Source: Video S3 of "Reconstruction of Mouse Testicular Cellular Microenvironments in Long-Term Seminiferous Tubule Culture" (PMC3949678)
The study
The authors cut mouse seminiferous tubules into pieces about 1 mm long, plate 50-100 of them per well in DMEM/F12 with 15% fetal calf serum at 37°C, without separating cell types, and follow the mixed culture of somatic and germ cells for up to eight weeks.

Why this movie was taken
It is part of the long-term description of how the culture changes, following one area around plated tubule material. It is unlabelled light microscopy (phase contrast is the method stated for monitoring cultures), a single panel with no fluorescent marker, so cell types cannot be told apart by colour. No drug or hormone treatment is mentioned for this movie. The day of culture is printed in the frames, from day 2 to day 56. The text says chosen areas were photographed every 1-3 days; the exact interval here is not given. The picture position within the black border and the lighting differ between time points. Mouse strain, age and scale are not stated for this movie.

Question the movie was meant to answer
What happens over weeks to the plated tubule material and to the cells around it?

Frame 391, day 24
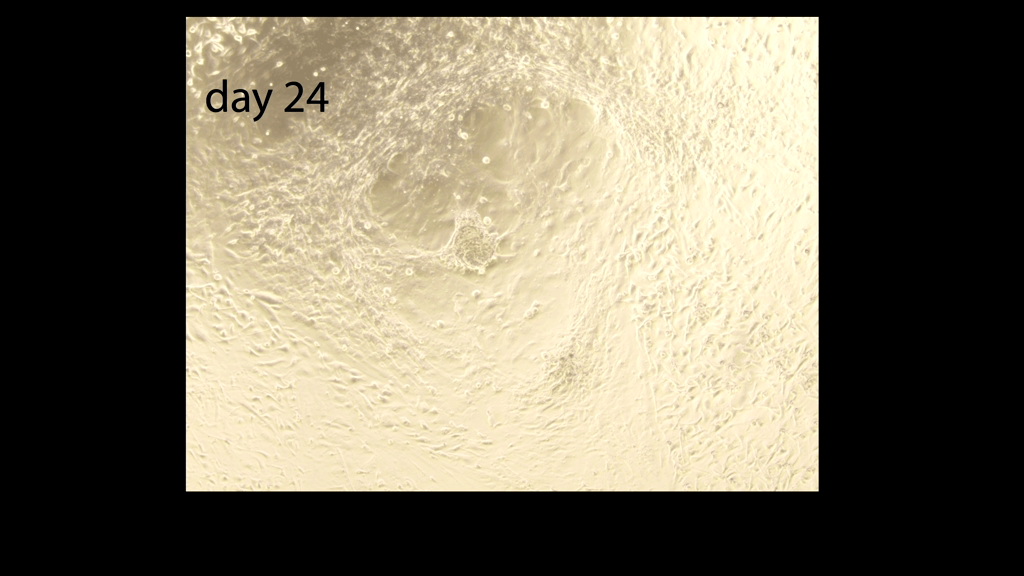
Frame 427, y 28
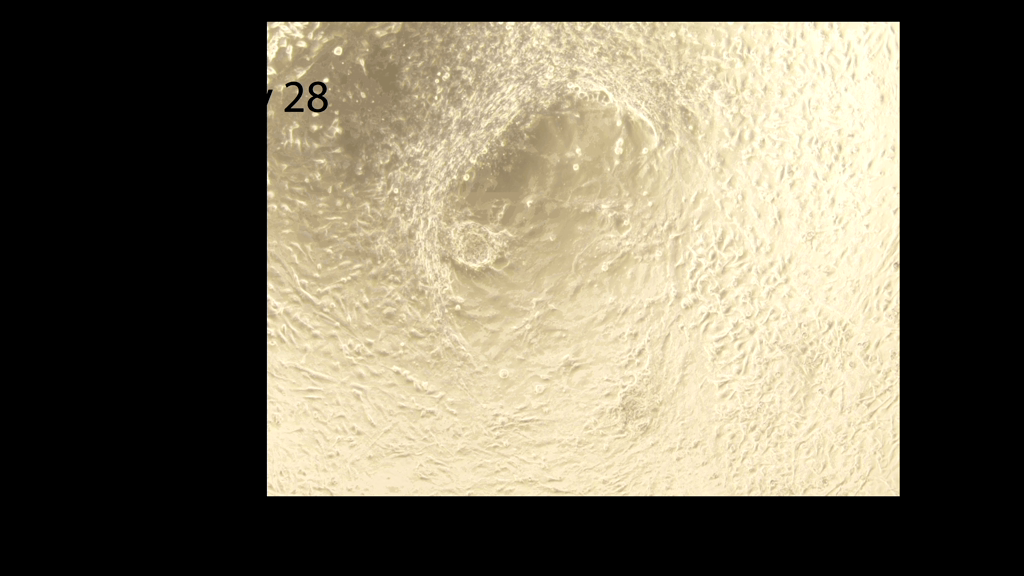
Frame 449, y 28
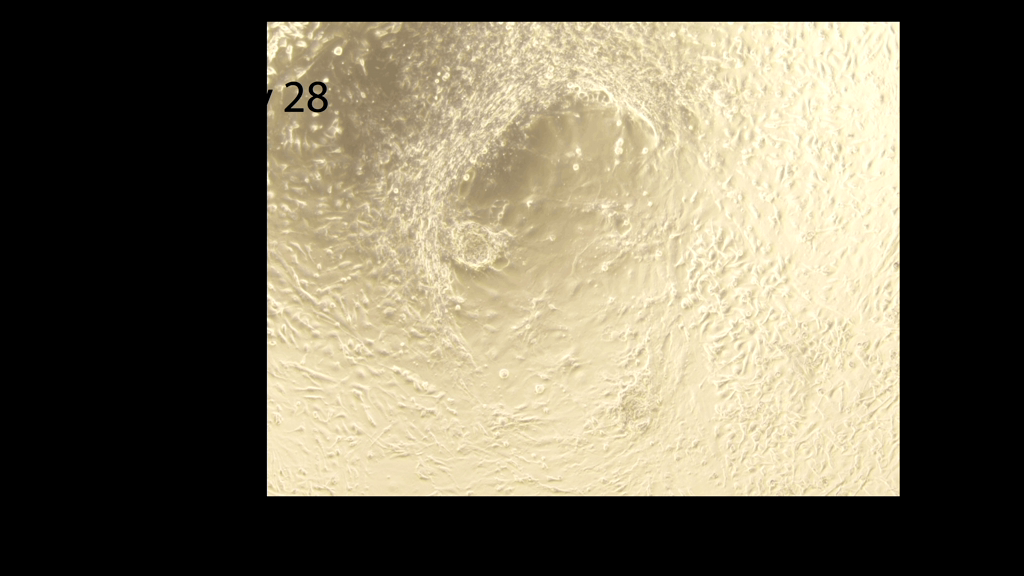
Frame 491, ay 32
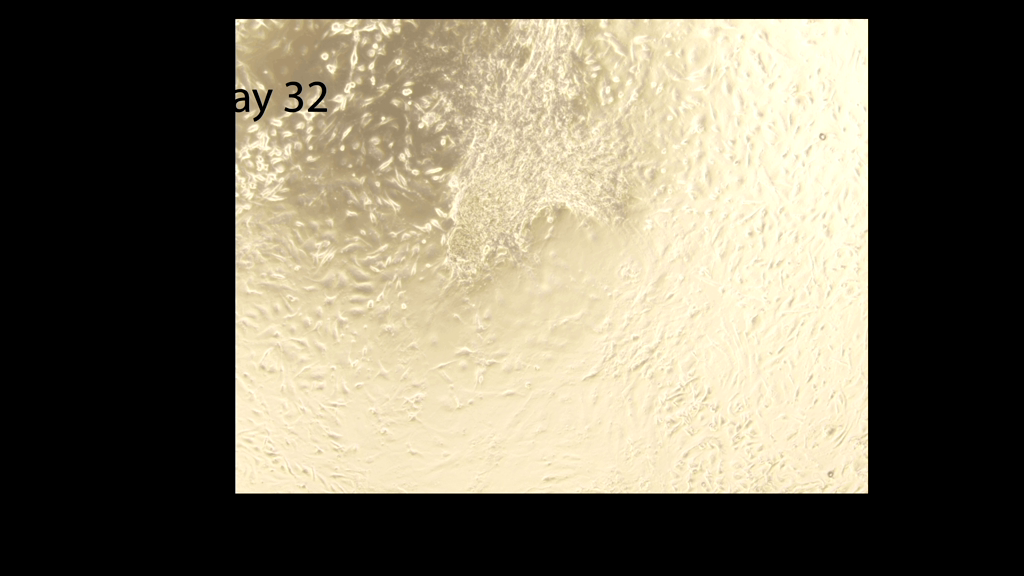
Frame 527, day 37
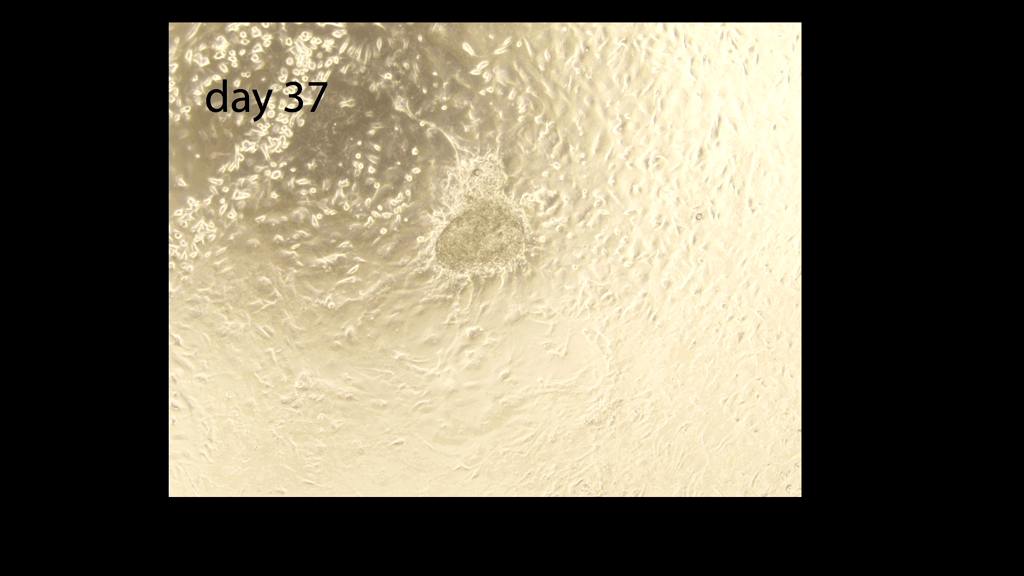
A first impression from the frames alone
The somatic rim builds for about two weeks, then collapses into a compact body. Seen: a curved rim thickens around the flat area by days 24-26, with a taut arched strand still present at day 30. By day 32 the long arch is gone and a dense granular mass with a short concave edge replaces it. By day 37 this is a smooth oval about two and a half times the area of the earlier aggregate. Known: contractile cells can build tension in an adherent sheet until anchorage fails. Inference: slow build-up, abrupt release and rounding resemble mechanical failure of a tensed sheet, so the final tubule-like aggregate may be largely made by sheet retraction, not by survival or growth of tubule tissue. The release itself falls between photographs.

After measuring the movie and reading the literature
Contracting cell rim gathers into a compact clump
In one field of a weeks-long mouse testis culture, a thickened rim of cells loses its arch and the dense sheet shrinks over about five to seven days while a leftover tubule clump grows about threefold, a cluster-forming process the authors already describe and use this very movie to show.

The tests that would decide the mechanism are missing: this one event has no stain, label, inhibitor or force measurement, and recoil cannot be measured because consecutive photographs do not register, even in quiet intervals. What follows separates what is seen from what is inferred.

Seen, in one field of one movie: a remnant of tubule sits at the edge of a sparse, flat area. Over about two weeks a dense curved rim forms around that area, ending by day 30 in an arched strand. By day 32 the arch is gone and a dense sheet reaches the remnant; by day 37 there is a compact clump with a paler second lobe. The first reader was right about that. The fall is not one abrupt collapse, though. Hand-traced sheet plus body covers at least 33,300 px2 on day 32, 22,000 on day 35 and 8,100 on day 37. The compact body stays at 1,200-1,650 from day 18 to 30, then reaches 2,100 on day 35 and 4,600 on day 37.

The timing favours recruitment of the sheet over growth of the remnant. Some measurements speak against a simple transfer: the sheet loses far more area than the body gains, separate cells become prominent nearby, and the body shrinks again after day 42. Thickness was not measured, so what the clump is made of remains untested.

Other movies show parts of this sequence, none the whole (0 of 5). In S2 the rim of one round hole holds, retreats about 90 pixels in about two hours, holds, and retreats again. In S4 a clump compacts slowly, days 24-46. S1, S7 and S8 form clusters or cords. Stepwise retreat therefore occurs in this culture system in at least one hole; tension and failure of the arch here are inference. A medium exchange, made every two to three days, could have triggered the arch loss.

The authors already give this explanation: networks tear and regrow and so appear contractile, smooth-muscle actin marks a retreating front, angiotensin II accelerates clustering, and this very movie is cited for remnants that gather cells. Rat testis cultures likewise showed cell-free zones opening, contractions at their edges and clusters joining. What is left is a date and rough areas from one event: ordinary. A labelled rim, a myosin inhibitor and continuous imaging from day 28 to 37 would settle the rest.

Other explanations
1. Directed migration toward the remnant (about 30% as an important contributor; not exclusive with retraction). For: the S3 caption says 'attraction of cells', and rat Sertoli cells migrate to clusters. Against: coherent concave edges here and stepwise rim retreat in 1 of 1 hole measured in S2.
2. Medium change triggered arch loss (about 25%). For: medium was exchanged every 2-3 days, so an exchange may well fall between day 30 and 32; dates are not given. Against: S2 rim retreats stepwise within 45 h of recording; whether medium was exchanged then is not stated, so this is weak. A trigger would not explain the slow compaction.
3. Growth of surviving tubule tissue (about 10% as main cause). For: body area rises. Against: flat days 18-30, then more than doubles days 35-37 as the sheet disappears. No proliferation marker.
4. Dispersal or loss of sheet cells accounts for much of the shrinking area (about 25% as a contributor). For: unbalanced areas, separate bright cells nearby. Against: the sheet narrows coherently towards the remnant.
5. Different field, reframing or focus (about 5% as the whole explanation). For: reframed at every photograph, photographs do not register, lower remnant not seen at day 32. Against: the aggregate is visible in the sheet at days 32 and 35.

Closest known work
Nearest: PMC3949678 (source, opened in large part): same movie, same class of event, same contractile explanation and same remnant-gathers-cells reading. Left as new: only the arch-loss date and rough areas, n = 1.
PMC3610873 (passages opened): immature rat Sertoli and peritubular cultures at about two weeks; cell-free zones open within hours and extend, contractions at their edges reunite clusters into elongate structures that later loosen from the wells. Same kind of mechanism; differs in species, single-cell start, speed, and cords rather than a rounded clump.
PMC8514103 (not opened; abstract opening in search): RAS induction turns a confined epithelial monolayer into a compact 3D aggregate, modelled with adhesion and active peripheral tension. A lead only.

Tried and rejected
Texture segmentation of the body: merged with the background from day 26 to about day 44, replaced by unblinded hand tracing. Block matching for movement or recoil: near null, also in quiet pairs, so uninformative. Single abrupt collapse into an oval: rejected, since the sheet persists at days 32 and 35. Pure growth of the remnant: disfavoured, not excluded. Literature searches for spontaneous sheet retraction in muscle or fibroblast cultures gave nothing closer.

